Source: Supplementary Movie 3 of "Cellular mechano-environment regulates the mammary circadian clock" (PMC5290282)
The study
The authors culture primary mammary epithelial cells (MECs) from PER2::Luc clock reporter mice in different physical surroundings, such as flat 2D substrata or 3D matrix, record the light they emit over days, and test whether the surroundings affect the cells' circadian clock.

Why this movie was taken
It is the 2D, low-density condition, where single cells can be followed; a companion movie shows low-density cells in 3D. The methods describe 2D culture on collagen I-coated plastic dishes. The cells carry PER2 fused to luciferase, so brightness in this single greyscale panel reports PER2::Luc level; no fluorescent marker is described. Images were taken on a Luminoview LV200 microscope with a cooled EM-CCD camera, one per hour; the printed clock runs from 0 to 71 hour over 72 frames. No scale bar is shown. Whether these cells were synchronised with dexamethasone beforehand is not stated for this movie.

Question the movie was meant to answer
How does the PER2::Luc signal of individual MECs on a 2D substratum behave over about three days?

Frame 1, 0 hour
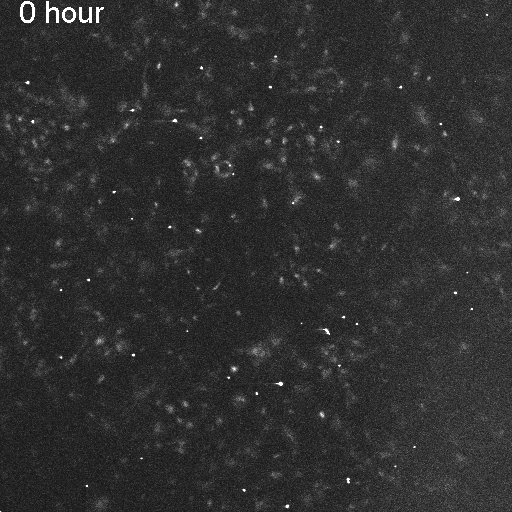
These mammary epithelial cells each carry their own circadian clock, and PER2 is one of its moving parts. From other work, CLOCK and BMAL1 switch on the Per and Cry genes; PER and CRY proteins build up over hours, enter the nucleus and shut down their own transcription. They are then phosphorylated and degraded, so the cycle restarts about once a day. Luciferase fused to PER2 makes each cell's light follow the amount of this protein, provided luciferin, ATP and oxygen are not limiting. In the gland these cells sit on soft matrix; here they are spread sparsely on stiff, collagen-coated plastic. The experiment asks whether single cells on that surface still cycle, how strongly, and whether they stay in step.

At the start, PER2::Luc is visible in about 300 soft patches of unequal brightness, some loosely grouped. Each is weak against the background, but one frame cannot say whether the population is at a high or a low point of its cycle. The unevenness could reflect different clock phases, different expression levels or different cell health. A few patches form rings with dim centres, possibly PER2 around a nucleus that holds little of it, or several cells around a gap. The sharp, saturated points are probably cosmic-ray or camera hits, so I do not count them as high-PER2 cells.

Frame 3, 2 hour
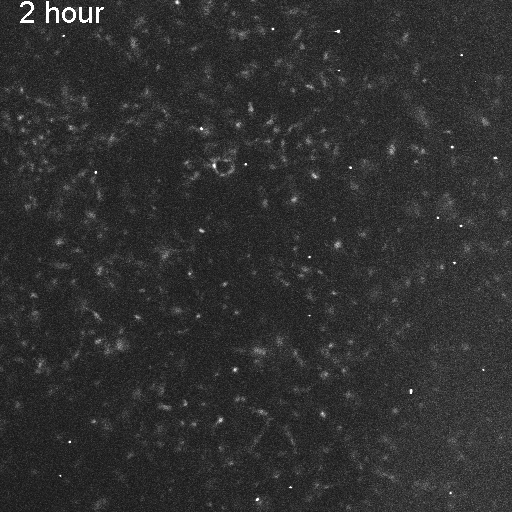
PER2::Luc edges up across the population over these two hours, by rather less than a tenth, in both halves of the field. Synthesis may still be slightly ahead of degradation, although settling of temperature or luciferin uptake at the start of recording could do the same. Two hours is under a tenth of a circadian cycle, so the phase is not yet clear. Many of the same cells still glow at similar strength, so their unequal PER2 levels last from hour to hour and are not just noise in single exposures. The sharp points change place every hour, which supports reading them as camera or cosmic-ray hits.

The cells themselves seem more active than their clocks. Several patches shift or change outline; one streak below the ring becomes a broader, star-like patch, probably a cell spreading or crawling on the stiff collagen-coated plastic, though focus or an overlapping neighbour could contribute. The most distinct ring keeps its dim centre throughout and looks more continuous now, with more total light and one side brighter, while its fainter neighbour breaks up. The persistence makes chance noise unlikely, but does not tell a PER2-poor nucleus from cells around a gap.

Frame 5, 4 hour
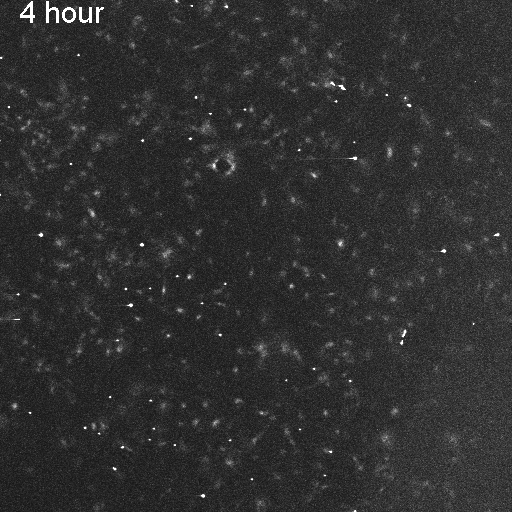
The mammary cells hold PER2::Luc almost level: the population's light changes by only a few per cent over these two hours, and cells that began brighter mostly remain brighter than their neighbours. PER2 synthesis and degradation are probably close to balance across the population. A compact cell below and to the right of the ring strengthens slightly by hour 3 and stays bright, while some broad, faint patches farther out weaken. If real, these opposite changes would fit clocks at different phases. Two hours is too short to show that, and movement or focus could produce the same small changes. The extra flashes at hour 4, some with straight tails, are camera events, not a burst of PER2.

Some cells hold their places while fainter streaks bend or break up, consistent with uneven crawling and spreading. The ring stays put and keeps its dim centre, but its rim is now thicker on one side. Because it is wider than most single patches, I lean slightly toward several cells around a gap, though one large, spread cell remains possible.

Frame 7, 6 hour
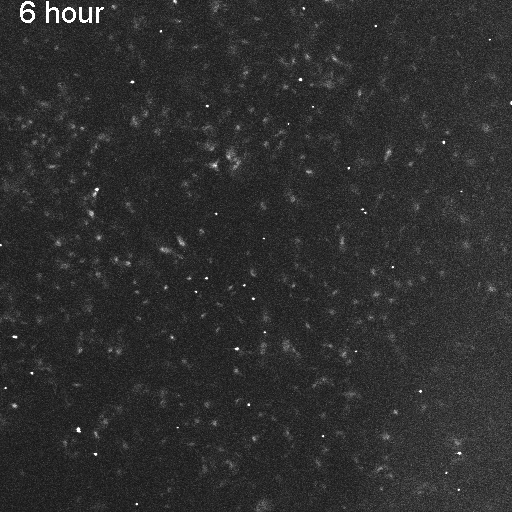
PER2::Luc starts to fall across the population: by hour 6 the cells' summed light is about a quarter below hour 4, by a similar fraction in both halves, while the background drops only slightly. PER2 degradation is probably beginning to exceed synthesis in many cells together, although two hours cannot separate this from a fall in luciferin or in health.

The cells rearrange at the same time. The ring opens: its lower rim thins by hour 5, and by hour 6 a compact patch on one side is separate from two patches on the other, while the light of the whole group hardly changes. This strengthens the case for several neighbouring cells around a gap that have pulled apart, although one cell changing shape or focus is not fully excluded.

Cell shape also affects how PER2::Luc looks. The compact cell below and to the right of the ring becomes longer and dimmer, with a smaller loss of total light than of peak brightness, probably as it spreads the protein over more area. Conversely, the star-like patch below the ring tightens into a short, bright body, and a faint neighbour sharpens beside it; contraction, crawling or real PER2 gain could each do this.

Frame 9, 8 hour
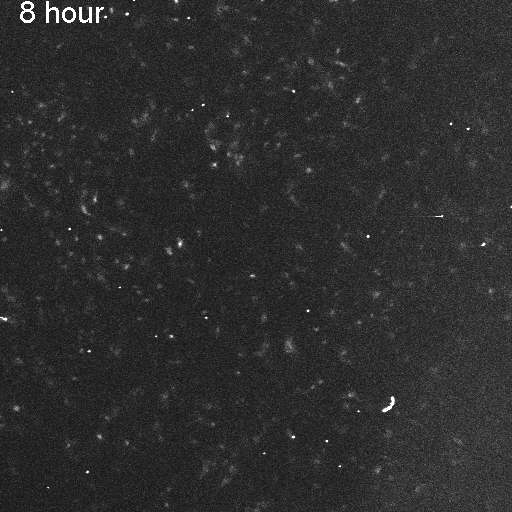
PER2::Luc keeps falling in most cells at once: the population's light drops by roughly another third from hour 6 to 8 and is now about half its level at hours 2 to 4. The diffuse background glow falls by only about two per cent, so a simple drop in exposure is unlikely. PER2 degradation is probably outpacing synthesis in many cells together, which would need clocks that are at least partly aligned. Falling luciferin or declining health could also dim them all, and only a later recovery could separate these from a clock phase.

The fade is uneven. Below the ring, the two neighbouring cells shorten from streaks into compact bodies by hour 7; one stays bright at hour 8 as the other dims, so contraction and PER2 level remain hard to separate. Where the ring opened, the compact patch persists while the two opposite it weaken and scatter, further favouring several cells over one. The brilliant curved streak appears only at hour 8 and is probably a particle track in the camera, not PER2.

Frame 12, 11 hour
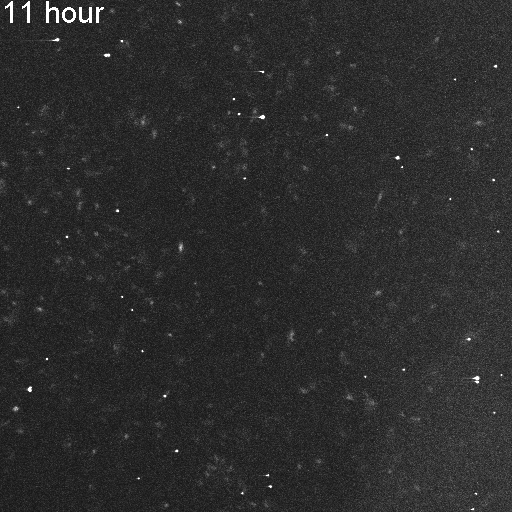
PER2::Luc keeps falling across the population, and by hour 11 its light is about a third of the level at hours 2 to 4. The dimming is gradual from hour 9 to 11: many faint cells approach background and the clustered cells lose contrast, while the background stays similar. Probably PER2 degradation is outrunning new synthesis in many cells, as expected on the falling side of the cycle once PER and CRY have repressed their own genes. A shared fall would also suggest partial alignment, perhaps from handling or fresh medium. Luciferin loss or declining health could dim cells too; only a later recovery would separate these from a clock trough.

Cells do not fade equally. Of the bright neighbouring pair, one persists as a short streak while its partner disappears into background. In the sparse region farther from the clusters, a diffuse patch becomes visible by hour 10 and remains at hour 11, perhaps a cell out of phase or one that crawled or changed focus. Another cell narrows at hour 10, then dims, so shape still confounds PER2 level.

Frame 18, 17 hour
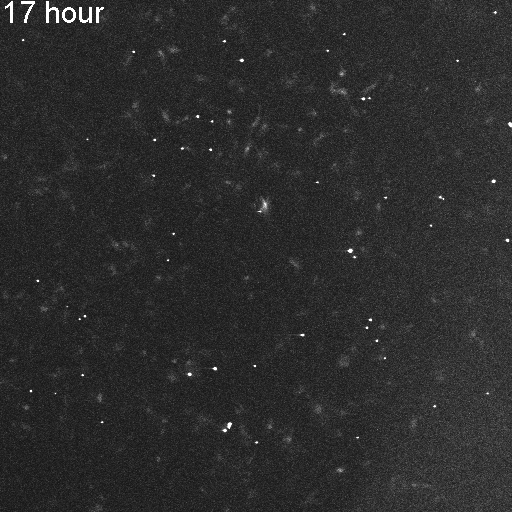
PER2::Luc passes through a low and begins to recover in some cells. The population is faintest around hours 13 to 14; by hours 16 to 17, several cells in the upper half glow more clearly, many of them elongated or branched. This weakens luciferin loss or general decline as the whole explanation for the earlier fade. Probably the repressive PER and CRY proteins have fallen far enough for CLOCK and BMAL1 to restart Per2 transcription, though focus and cell spreading may contribute.

The clearest riser, below the upper group, is barely visible at hour 11. It stretches into a thin streak by hour 13, then brightens while still elongated through hour 16, so contraction alone cannot explain its gain. Its compaction at hour 17 probably concentrates the signal further, and a camera hit may add to it. Meanwhile, the earlier bright short streak vanishes by about hour 14, and a slender cell to the riser's right dims after hour 15. Timing therefore seems to differ between cells, but one trough does not establish a rhythm.

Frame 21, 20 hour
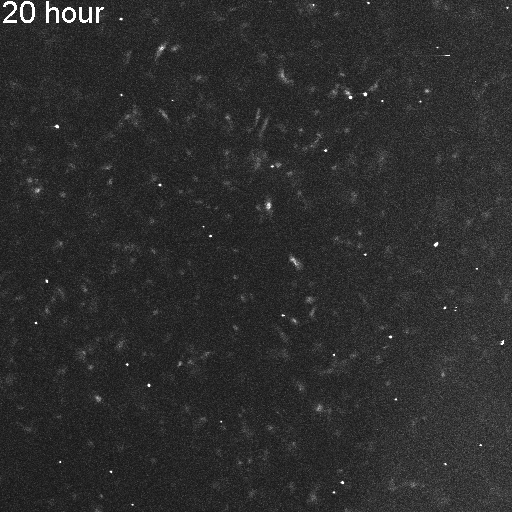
PER2::Luc recovery now spreads across most of the population, whose light has about doubled since the low at hours 13 to 14, so that low looks like a shared trough rather than a lasting loss of luciferin or health. More cells emerge in the lower half as well as the upper, against a steady background. Probably Per2 transcription has been released from repression in many cells, and new protein is outpacing degradation.

The best evidence is the cell below and to the right of the early riser: faint at hour 17, it is clearer at 18 and bright at 20 while keeping a similar elongated outline, so compaction alone cannot explain its gain. A camera hit probably exaggerates it at hour 19. An upper cell becomes visible only around hour 19, then strengthens.

The early riser, by contrast, has stopped gaining. Its core stays bright, but it shrinks, and its total light at hour 20 is about a quarter below hours 17 to 19. Losing light while tightening does not fit dilution, so its PER2 may already be past its peak, hours ahead of the rest. These staggered changes suggest loosely aligned clocks, although movement and focus still contribute.

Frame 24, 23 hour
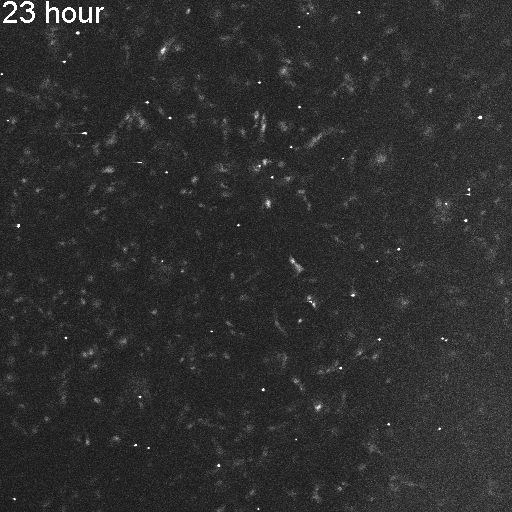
PER2::Luc is still accumulating across the population, 9 to 10 hours after the trough, as expected on the rising side of a roughly daily cycle. Translation of new PER2 is probably still outpacing its degradation, before repression takes hold again. Many faint cells in both halves emerge gradually from hour 21 to 23, so the recovery is not carried by a few bright cells.

The new risers make the case stronger. To the upper right of the early riser, an elongated cell brightens while lengthening, and two broad, diffuse patches farther out gain signal each hour without contracting. Spreading should dilute the light, so more PER2 is likely, although focus could contribute; each broad patch may be one flattened cell or several.

The early riser goes the other way: it is now a small, compact body and its total light keeps slipping, while the bright cell below it holds roughly steady. The riser is probably past its peak and the cell below near its own while others catch up, consistent with loosely aligned clocks.

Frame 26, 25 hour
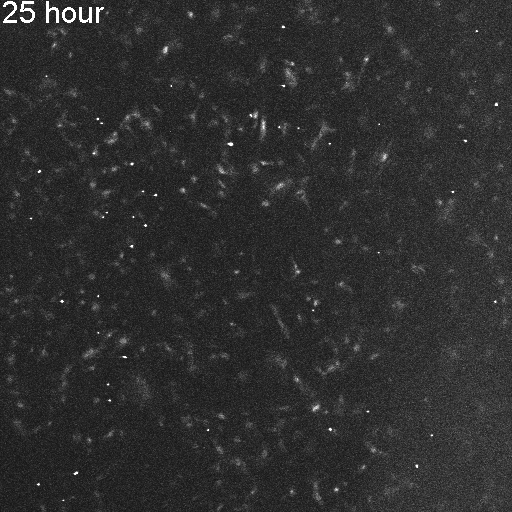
The population's PER2::Luc is still high and probably nearing its crest, with late cells gaining while the earliest fall. The early riser, already a compact body at hour 23, loses over a third of its light by hour 25 without spreading. The bright cell below it is a broad streak at hour 23, shortens at hour 24 and is thin and dimmer by hour 25, losing nearly half. Because both dim while small or getting smaller, dilution by spreading is an unlikely cause. PER2 degradation probably now exceeds synthesis there, though loss of focus or a rearranged cell body remains possible.

Other cells move the opposite way. A faint cell in the upper cluster brightens and lengthens each hour, so its gain does not come from compaction. A slender cell lower down extends into a longer, clearer streak, though its total light changes little. Together these fit loosely aligned clocks with staggered phases.

The inner of the two broad patches tightens around a bright centre with thin extensions, suggesting a single cell; its clearer outline now partly reflects shape. The Y-shaped cell beside it changes outline too, probably crawling.

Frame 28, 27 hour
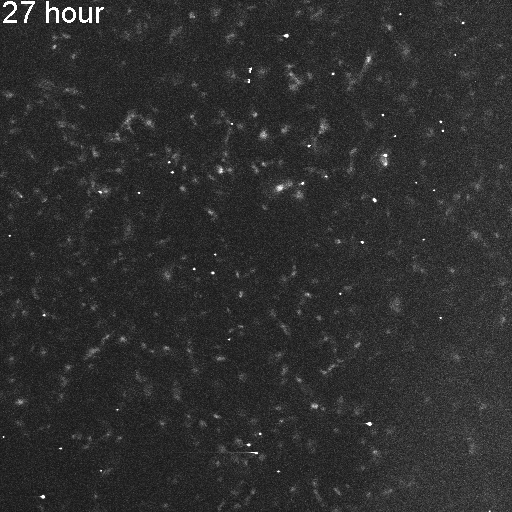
PER2::Luc is at its crest across the population, about 12 to 13 hours after the trough, as a roughly daily cycle would predict. Within that plateau the cells diverge. In the upper cluster, an elongated cell gains more than half again in total light from hour 25 through 27 while staying elongated, so PER2 is probably still accumulating there. Below the cluster, the early riser fades almost to background while staying small, and the bright cell beneath it also keeps dimming. Light lost without spreading is hard to explain by dilution, so PER2 degradation probably exceeds synthesis in both, although a shift in focus remains possible. The slender cell farther down shortens with little clear change in its total light.

Elsewhere cell shape changes faster than the clock. A narrow upright cell in the upper cluster holds its form to hour 26, then becomes a round body by hour 27, probably by retracting its ends. Rounding before division is possible, but no daughters are visible. The Y-shaped cell also shortens toward one end, consistent with crawling.

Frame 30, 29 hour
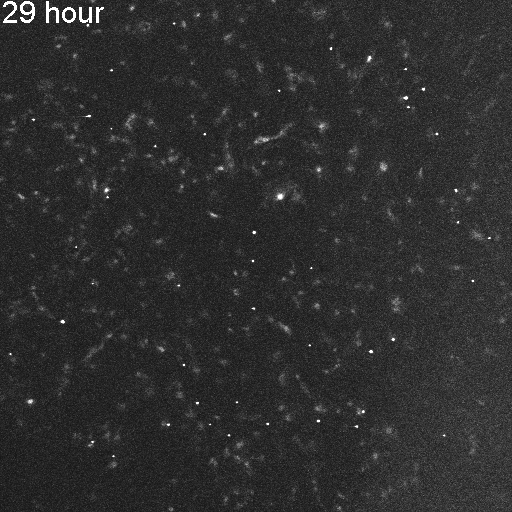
PER2::Luc may be passing its crest: many cells now weaken while only a few gain. The branched group in the upper left and the long streak in the lower left dim from hour 27 to 29 with little change of place, and the Y-shaped cell fades too. Background stays similar, so PER2 degradation is probably starting to exceed synthesis, about 15 hours after the trough. Two hours cannot prove this, and focus could contribute. A slender cell near the middle of the lower half brightens instead, which fits loosely aligned clocks.

Shape changes dominate the brightest cells. In the upper cluster, a bright elongated cell draws into a round body by hour 28 and is more compact at 29, so its higher peak need not mean more PER2. Just above it, two separate compact patches become one continuous streak: the nearer patch stays bright as the other extends toward it by hour 28. They could be two cells making contact or one cell re-spreading; the light cannot show a boundary. No division is evident.

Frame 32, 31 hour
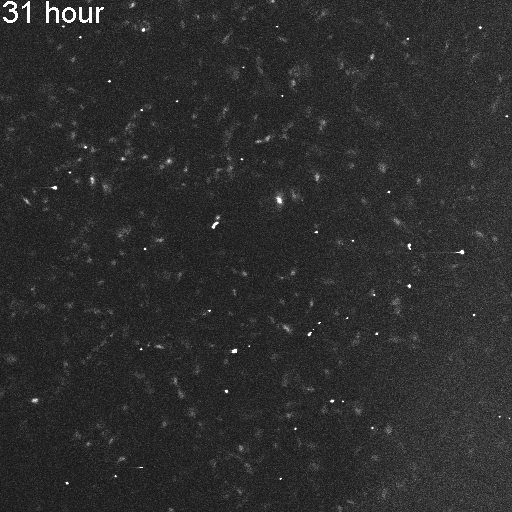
PER2::Luc is now falling across much of the population, so the crest suspected at hour 29 is more convincing. PER2 degradation is probably exceeding synthesis in many cells as PER and CRY again repress *Per2* transcription. The long streak in the lower left fades stepwise through hours 30 and 31 without moving or spreading, and the branched upper-left group and the broad patch far to the lower right also weaken against a similar background. Focus could contribute, but would less easily dim such scattered cells together.

The slender cell in the lower half holds its brightness, while a diffuse cell to the right of the clusters becomes clearer and more compact, so phases still seem staggered, although compaction may explain that gain.

In the upper cluster, the joined streak thins by hour 30 and separates into two patches by hour 31, favouring two cells in brief contact, though one cell with a dim middle remains possible. The rounded cell below lengthens slightly without visible daughters, which weakens the case for division.

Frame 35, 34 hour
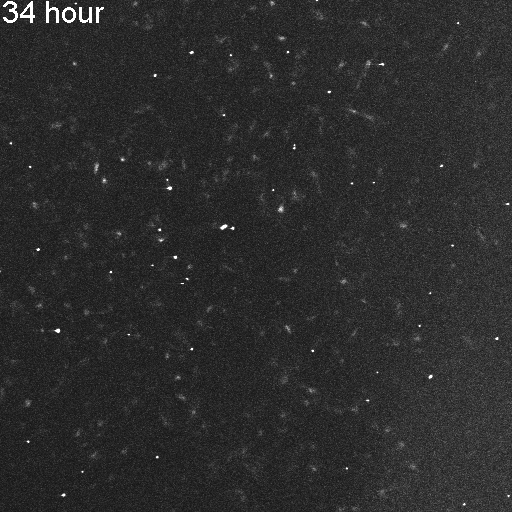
PER2::Luc keeps falling across the population, now 7 to 9 hours past the crest at hours 25 to 27, so these cells are probably heading for a second trough. The branched upper-left group and the long lower-left streak lose contrast through hours 32 and 33 and are barely visible by 34. PER2 degradation probably still exceeds synthesis while *Per2* transcription stays repressed, though gradual luciferin loss could add to the decline until a recovery rules it out as the main cause.

The rounded cell in the upper cluster gives cleaner evidence: it dims stepwise and shrinks while staying compact, so spreading cannot explain its loss. Its earlier brightness was probably compaction on top of a real PER2 peak.

Shape keeps changing as the clocks run down. On the left, a diffuse cell narrows into a short streak beside its elongated neighbour, then compacts, keeping its signal visible. In the upper right, two long, thin cells become clearer by hour 34, perhaps by stretching or from later clock phases.

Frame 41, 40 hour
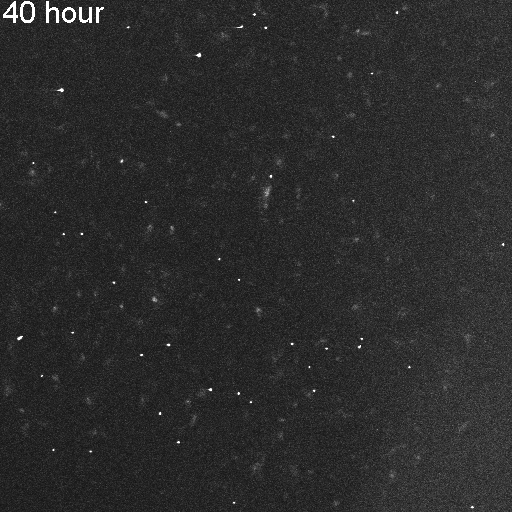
PER2::Luc has sunk close to a second population-wide low, roughly a day after the trough at hours 13 to 14, as circadian repression of *Per2* would predict. Most faint cells are near background by hours 37 to 40, and the two long, thin cells in the upper right fade away, so their late brightness did not last. General recovery is not yet evident, so luciferin loss could still deepen the fall.

Below the upper cluster, neighbouring cells diverge. A compact cell dims stepwise and is lost by hour 39 without obvious spreading, probably as PER2 degradation outpaces synthesis. Its upper-left neighbour, barely visible at hour 34, brightens through hours 37 to 39 while lengthening, so compaction cannot explain the gain. It may be an early or out-of-phase clock, though focus could contribute.

Another cell, lower left of this pair, emerges around hour 36, compacts by hour 39 and weakens at 40. That is fast for a circadian swing, so shape or focus probably dominates.

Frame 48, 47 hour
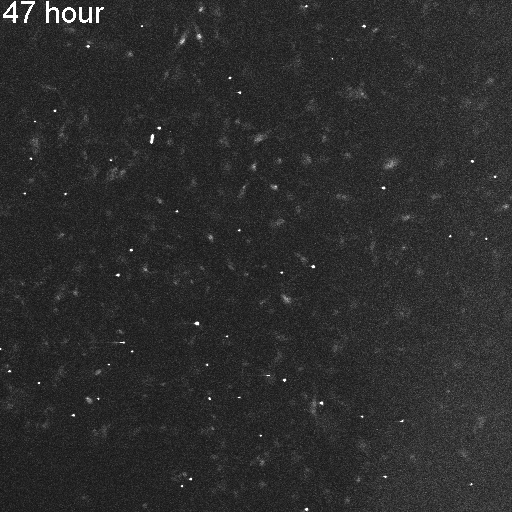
PER2::Luc is rising again across the population, so the second low was a trough and luciferin loss cannot be its main cause. Most cells stay near background through hours 41 to 42; many reappear by hour 44, and more strengthen through 47 in both halves, against a similar background. CLOCK and BMAL1 are probably driving *Per2* again as repression lifts. The two lows, near hours 13 and 39, lie about 26 hours apart, a circadian spacing. This recovery is slower than the first: eight hours after the low the light has about doubled, where it had nearly tripled before.

Near the upper edge, a pair of elongated cells emerges around hour 44 and stays bright to 47 without rounding up, so more PER2 is likely. The cell that brightened early below the upper cluster does the reverse. It compacts into an intense body with peak total light at hours 42 to 43, then loses about three quarters by hour 47 while staying small, as its neighbours rise. Compaction alone cannot explain that rise and fall, so an out-of-phase clock is likely, though focus remains possible. It lies close to where the early riser faded out by hours 27 to 28, so it may be the same cell one cycle later, but I could not follow it through the gap.

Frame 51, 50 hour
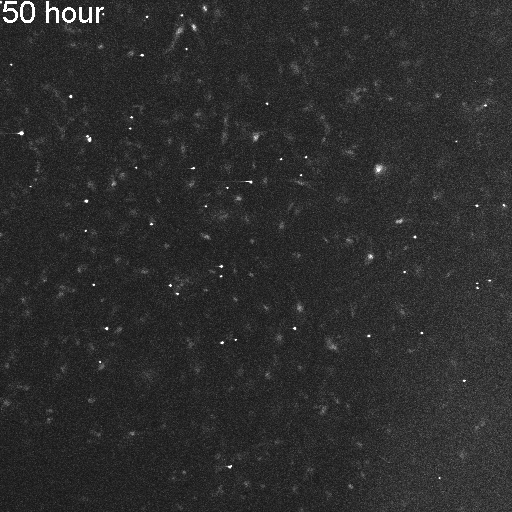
PER2::Luc gains a little more across the population to about hour 49 and then levels, now about a day after the crest at hours 26 to 27. *Per2* synthesis and PER2 degradation are probably coming into balance. The level reached is only about half that of the earlier crest, and fewer cells glow distinctly. Weaker single-cell rhythms, clocks drifting apart, cell loss or less luciferin could each lower it.

Two cells give the cleaner evidence of continued gain. Near the centre, a slender cell appears around hour 48 and strengthens while staying long and thin, and a cell in the lower half goes from a faint patch to a brighter, broader body by hours 49 to 50. Compaction explains neither gain, though focus could contribute. The brightest cell, on the right, tightens from a broad oval by hour 48; its total light also rises by about a third from hour 47 to 50, so contraction is not the whole cause. An upright cell below it rounds up by hour 50, mixing shape with PER2.

Other cells have stopped rising. The upper-edge pair dims after hour 48 as one cell extends a long tail, probably spreading its PER2 thinner. Two compact cells below the upper cluster weaken, which fits staggered phases.

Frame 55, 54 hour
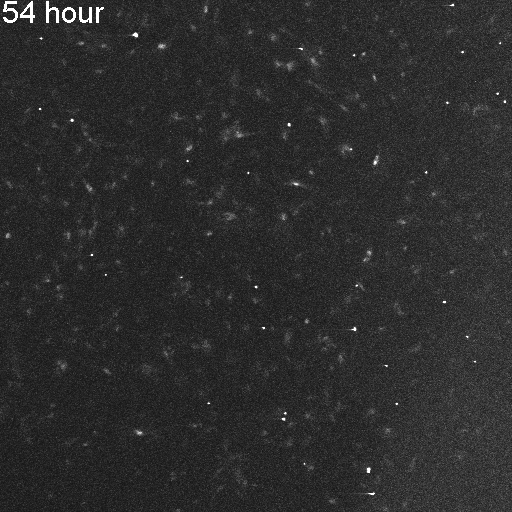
PER2::Luc passes a second, weaker crest: the population's light is level from hour 50 to 52, then slips by about an eighth by hour 54. The crest falls roughly 25 hours after the one at hours 26 to 27 but reaches only about half its height. *Per2* synthesis has probably just begun to fall behind PER2 degradation in more cells than not. The lower height could mean weaker cycling in each cell, clocks drifting apart, cell loss or dwindling luciferin; brightness alone cannot choose.

Cells differ within this turning point. The slender central cell and an elongated cell in the lower left brighten by hour 54, though both gain a tighter core, so contraction contributes. A compact cell below the centre shrinks and dims stepwise from hour 51 without spreading, which fits degradation already winning there; focus remains possible.

Crawling reshapes other cells. At the upper edge, the long-tailed cell's body moves along its extension, brightens as it compacts at hour 52, then dims; the tail was probably a leading process. The brightest cell on the right narrows and stretches after hour 52 and loses more than half its total light by hour 54, too much for stretching alone. The rounded cell below it resolves into two adjacent patches at hour 54. Division is possible, but a dumbbell-shaped cell or overlapping neighbour is not excluded.

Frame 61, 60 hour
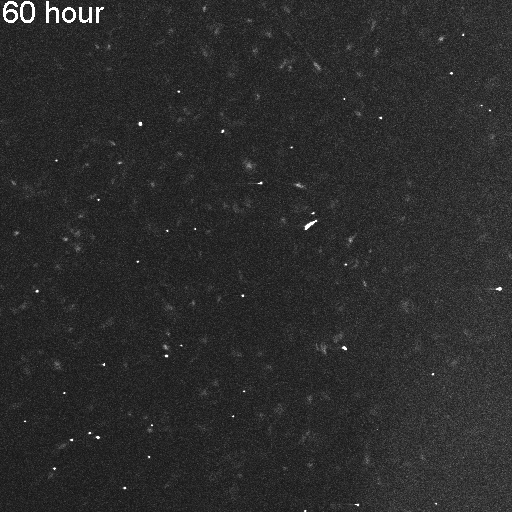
PER2::Luc is falling again across most of the population, so hours 49 to 52 were a second crest in this recovery, about a day after the one at hours 26 to 27. Many cells in both halves lose contrast from hour 56 to 60 while the background hardly darkens, and by hour 60 the light is little more than half the crest. PER2 degradation is probably outpacing synthesis as PER and CRY repress *Per2* again, though luciferin loss could contribute. The formerly brightest cell on the right fades stepwise and is lost by about hour 57 without obvious spreading. The slender central cell remains clear until about hour 59, then dims and shortens, so its fall seems later.

Not every change follows the shared fall. A diffuse cell to the central cell's upper left becomes clearer at hours 59 to 60, perhaps out of phase, crawling or coming into focus. Near the upper edge, a cell keeps a compact body while a long, thin tail becomes visible behind it, probably through polarised crawling.

The two patches noted at hour 54 appear as one compact body at hours 55 and 56, which weakens the case for division.

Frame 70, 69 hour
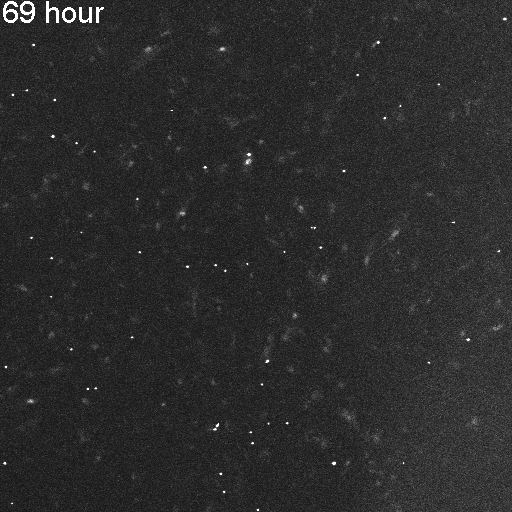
PER2::Luc reaches a third low at about hours 61 to 65 and then begins a slight recovery. By hour 69 the population's light is only about a fifth above that floor, as a few more cells emerge against a similar background. The low falls about 25 hours after the one near hour 39, so CLOCK and BMAL1 are probably starting to drive *Per2* again as repression lifts. The rise is much weaker than after either earlier low, so it argues only mildly against luciferin loss, and fading rhythms or scattered phases probably contribute.

On the right, two elongated cells barely visible at hour 66 brighten by 68 and stay long, so compaction cannot explain their gain, though focus could contribute.

Near the centre, the slender cell fades out by about hour 66, while the diffuse cell to its upper left rises to a peak around hour 63 and stays bright through the low. Its core tightens, but its total light also grows by about half between hours 60 and 63, so an out-of-phase clock fits better than compaction alone. The population still shows a daily rhythm, but the cells are only loosely aligned.

